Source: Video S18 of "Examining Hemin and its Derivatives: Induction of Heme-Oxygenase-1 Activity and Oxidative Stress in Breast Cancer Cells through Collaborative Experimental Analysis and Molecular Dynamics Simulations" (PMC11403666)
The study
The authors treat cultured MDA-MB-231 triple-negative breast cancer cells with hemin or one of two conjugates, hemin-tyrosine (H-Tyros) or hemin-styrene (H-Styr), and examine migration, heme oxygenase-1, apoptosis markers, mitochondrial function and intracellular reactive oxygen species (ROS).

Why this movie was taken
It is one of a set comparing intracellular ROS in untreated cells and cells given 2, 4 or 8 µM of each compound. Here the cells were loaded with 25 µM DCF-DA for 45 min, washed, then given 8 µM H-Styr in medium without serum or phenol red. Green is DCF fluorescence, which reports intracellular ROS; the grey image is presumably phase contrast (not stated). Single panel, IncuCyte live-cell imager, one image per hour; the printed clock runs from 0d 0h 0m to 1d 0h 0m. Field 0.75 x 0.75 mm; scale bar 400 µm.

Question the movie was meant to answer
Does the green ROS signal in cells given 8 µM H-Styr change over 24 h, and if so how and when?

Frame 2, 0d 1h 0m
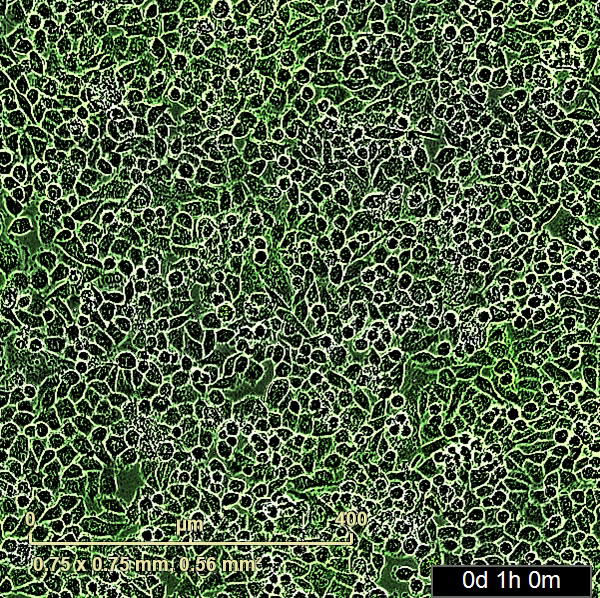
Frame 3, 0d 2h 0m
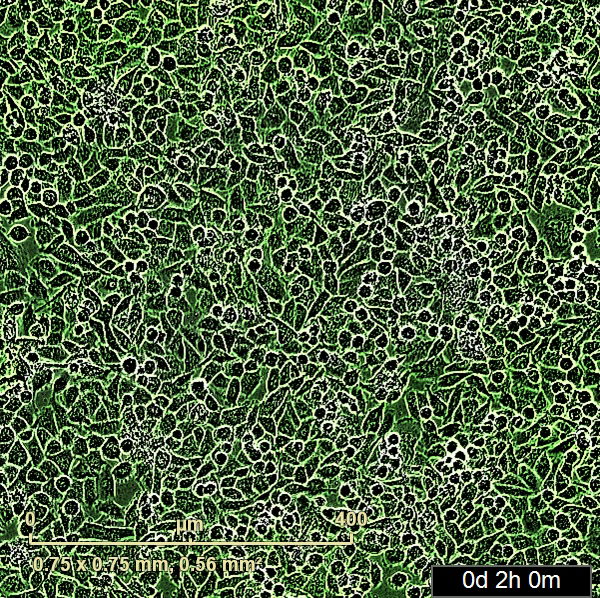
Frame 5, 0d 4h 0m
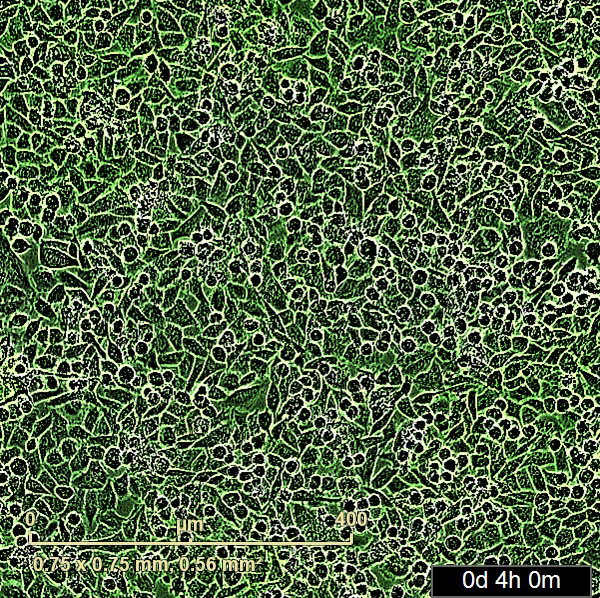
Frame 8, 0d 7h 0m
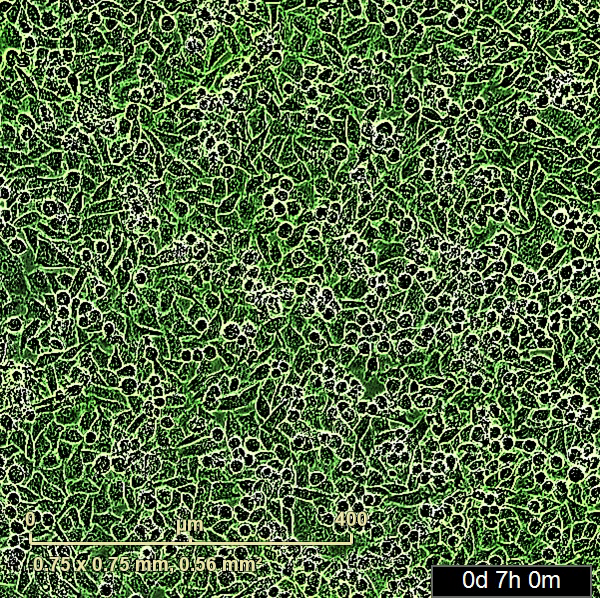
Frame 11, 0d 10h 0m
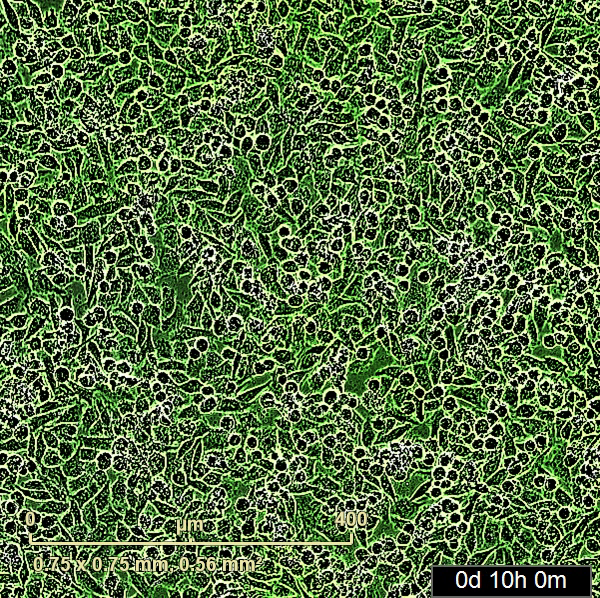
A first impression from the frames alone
The probe signal rises in bare ground as much as in the cell layer. Seen: gaps are dim at 1 h and clearly brighter by 13-24 h, in step with the cells, with no sharp drop at gap borders. Known: DCFH and DCF can leak from cells, and heme compounds can oxidise DCFH directly. Inference: much of the rise may be DCFH oxidised in the medium, perhaps by H-Styr itself, rather than intracellular ROS. This bears directly on the movie's question. Out-of-focus light, compound or plate fluorescence and display blending are alternatives.

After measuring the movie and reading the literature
The ROS dye brightens even where no cells lie
In one field of cells given 8 µM H-Styr, the green oxidation-dye signal climbs in apparently bare patches at least as much as over the cells, and patch green is also raised in the three other heme-compound movies opened but low and flat in both untreated controls, so the movie alone cannot show that its rise comes from inside cells.

The dye DCF is meant to light up inside oxidatively stressed cells. The decisive tests cannot be run from these movies: the raw channel, compound plus dye without cells, compound on cells without dye, and imaging before and after a medium change. What follows is what the display images allow.

The first reader saw bare patches brighten with the cells under 8 µM H-Styr, and the pixels bear this out in the one field available. The overlay multiplies green by a sharpened phase image, so black cell interiors cannot display green. Comparing only pixels of equal grey level, gap cores go from 29 at 1-3 h to 52 at 19-24 h; the cell layer from 23 to 36. The signal does not fall toward gap centres. That gaps are brighter than cells is not safe, since high-reading gaps in the controls show a similar offset. That they rise at least as much is, with the caveat that early gaps are few and in other places.

The controls carry the weight. Dye-free cells show green gaps at about 20 units, so about two fifths of the late gap reading is background. But that is flat for 24 h, and the untreated dye-loaded movie is flat at 25-27 (2 of 2). Raised gap green appears in 3 of 3 other compound movies, but rises in only 2: 2 µM H-Styr (30 to 42) and hemin (39 to 67). H-Tyros gaps start at 49 and end at 45.

My preferred cause is DCF outside cells, at about 55%; this is inferred, not seen. DCF readily leaves hepatocytes, and others washed hemin away to stop it oxidising a sister dye in the medium. Leakage and direct oxidation by the compound cannot be separated, so the reader's specific mechanism remains untested. Evidence against a simple medium signal: late fields under 8 µM H-Styr and hemin are brighter in the centre, and gap readings covary with nearby cells. Both would suit out-of-focus light from cells, the main surviving rival at about 25%.

The paper treats the signal as intracellular; the passages, Fig 5 and Fig S3 show no gap signal and no cell-free dye control. Fig 5c has 8 µM H-Styr falling to untreated level by 24 h and lying below 2 µM, while the movies stay bright with 8 µM at or above 2 µM. Object-based scoring that discards diffuse light could explain this, but it is one field each and the display scaling is unknown.

So: a real, control-backed observation of a known class of probe problem, with cause unproven.

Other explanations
1. Out-of-focus or scattered light from neighbouring cells, including rounded cells above focus (about 25%). For: widefield, narrow gaps, more rounded cells late, gap readings covary with neighbours, uneven field. Against: no decline toward gap centres up to about 11 µm inside; gap readings not below cells. Not excluded, as most main-movie gaps are small.
2. Green fluorescence of the compound, its breakdown products or a film on the plate (about 10%). Hemin is not expected to be a green emitter (established knowledge), but compound without dye was never shown. Not testable here.
3. Thin cell lamellae or secreted material in the gaps (about 5%). Gaps look smooth with small dots, without cell texture.
4. Display background or blending (under 5% for the rise, but it explains the baseline). Dye-free gaps look green at about 20 units; both controls stay flat for 24 h, and simulated bias of about 10% cannot turn 29 into 52.
5. Dye loading or slow auto-oxidation alone: disfavoured by the untreated DCF-loaded movie, flat at 25-27.

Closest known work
Nearest: PMC8147027 (passages opened): DCF enters and leaves hepatocytes, about 50% lost by 20 min, DCF seen in extracellular spaces, and DCF in the medium can interfere. Same: extracellular DCF confounds a cell reading. Differs: hepatocytes, no heme compound.
PMC521072 (passages opened): neurons were washed free of hemin before a related dye, 'in order to prevent oxidation of DHR by hemin in the medium'. Closest to the heme route; a precaution, different dye.
PMC9329753 (passages opened): mitochondrial inhibitors convert DCFH2-DA to DCF without cells; asks for cell-free controls. No heme gap imaging.
PMC7511955 (passages opened): hemin-treated colonocytes loaded afterwards, washed, read by flow cytometry.
PMC4893053 (abstract only): cell-free H2DCFDA conversion by a flame retardant.
Left as new: only the time course of gap signal in this dataset, in four compound movies against two controls. The probe problem itself is known.

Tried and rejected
Strict low-variance gap mask: found almost no gaps in the main movie, replaced. Gap excess over cells as real extracellular brightness: rejected because high-reading gaps in controls show a similar ratio. Chroma subsampling as the cause: simulated, small effect. Uniform field as proof of medium signal: failed, the late main and hemin fields are brighter in the centre. Fixed-gap tracking over 1-24 h: not possible, gaps close and reopen. Gap-centre decline is seen in one control window (dye-free 12-16 h, 22 at the edge to 16 deep inside), so background light is not perfectly even either. Drift: a jump of up to about 19 px around 3-4 h in all five movies tested, harmless to this measure.

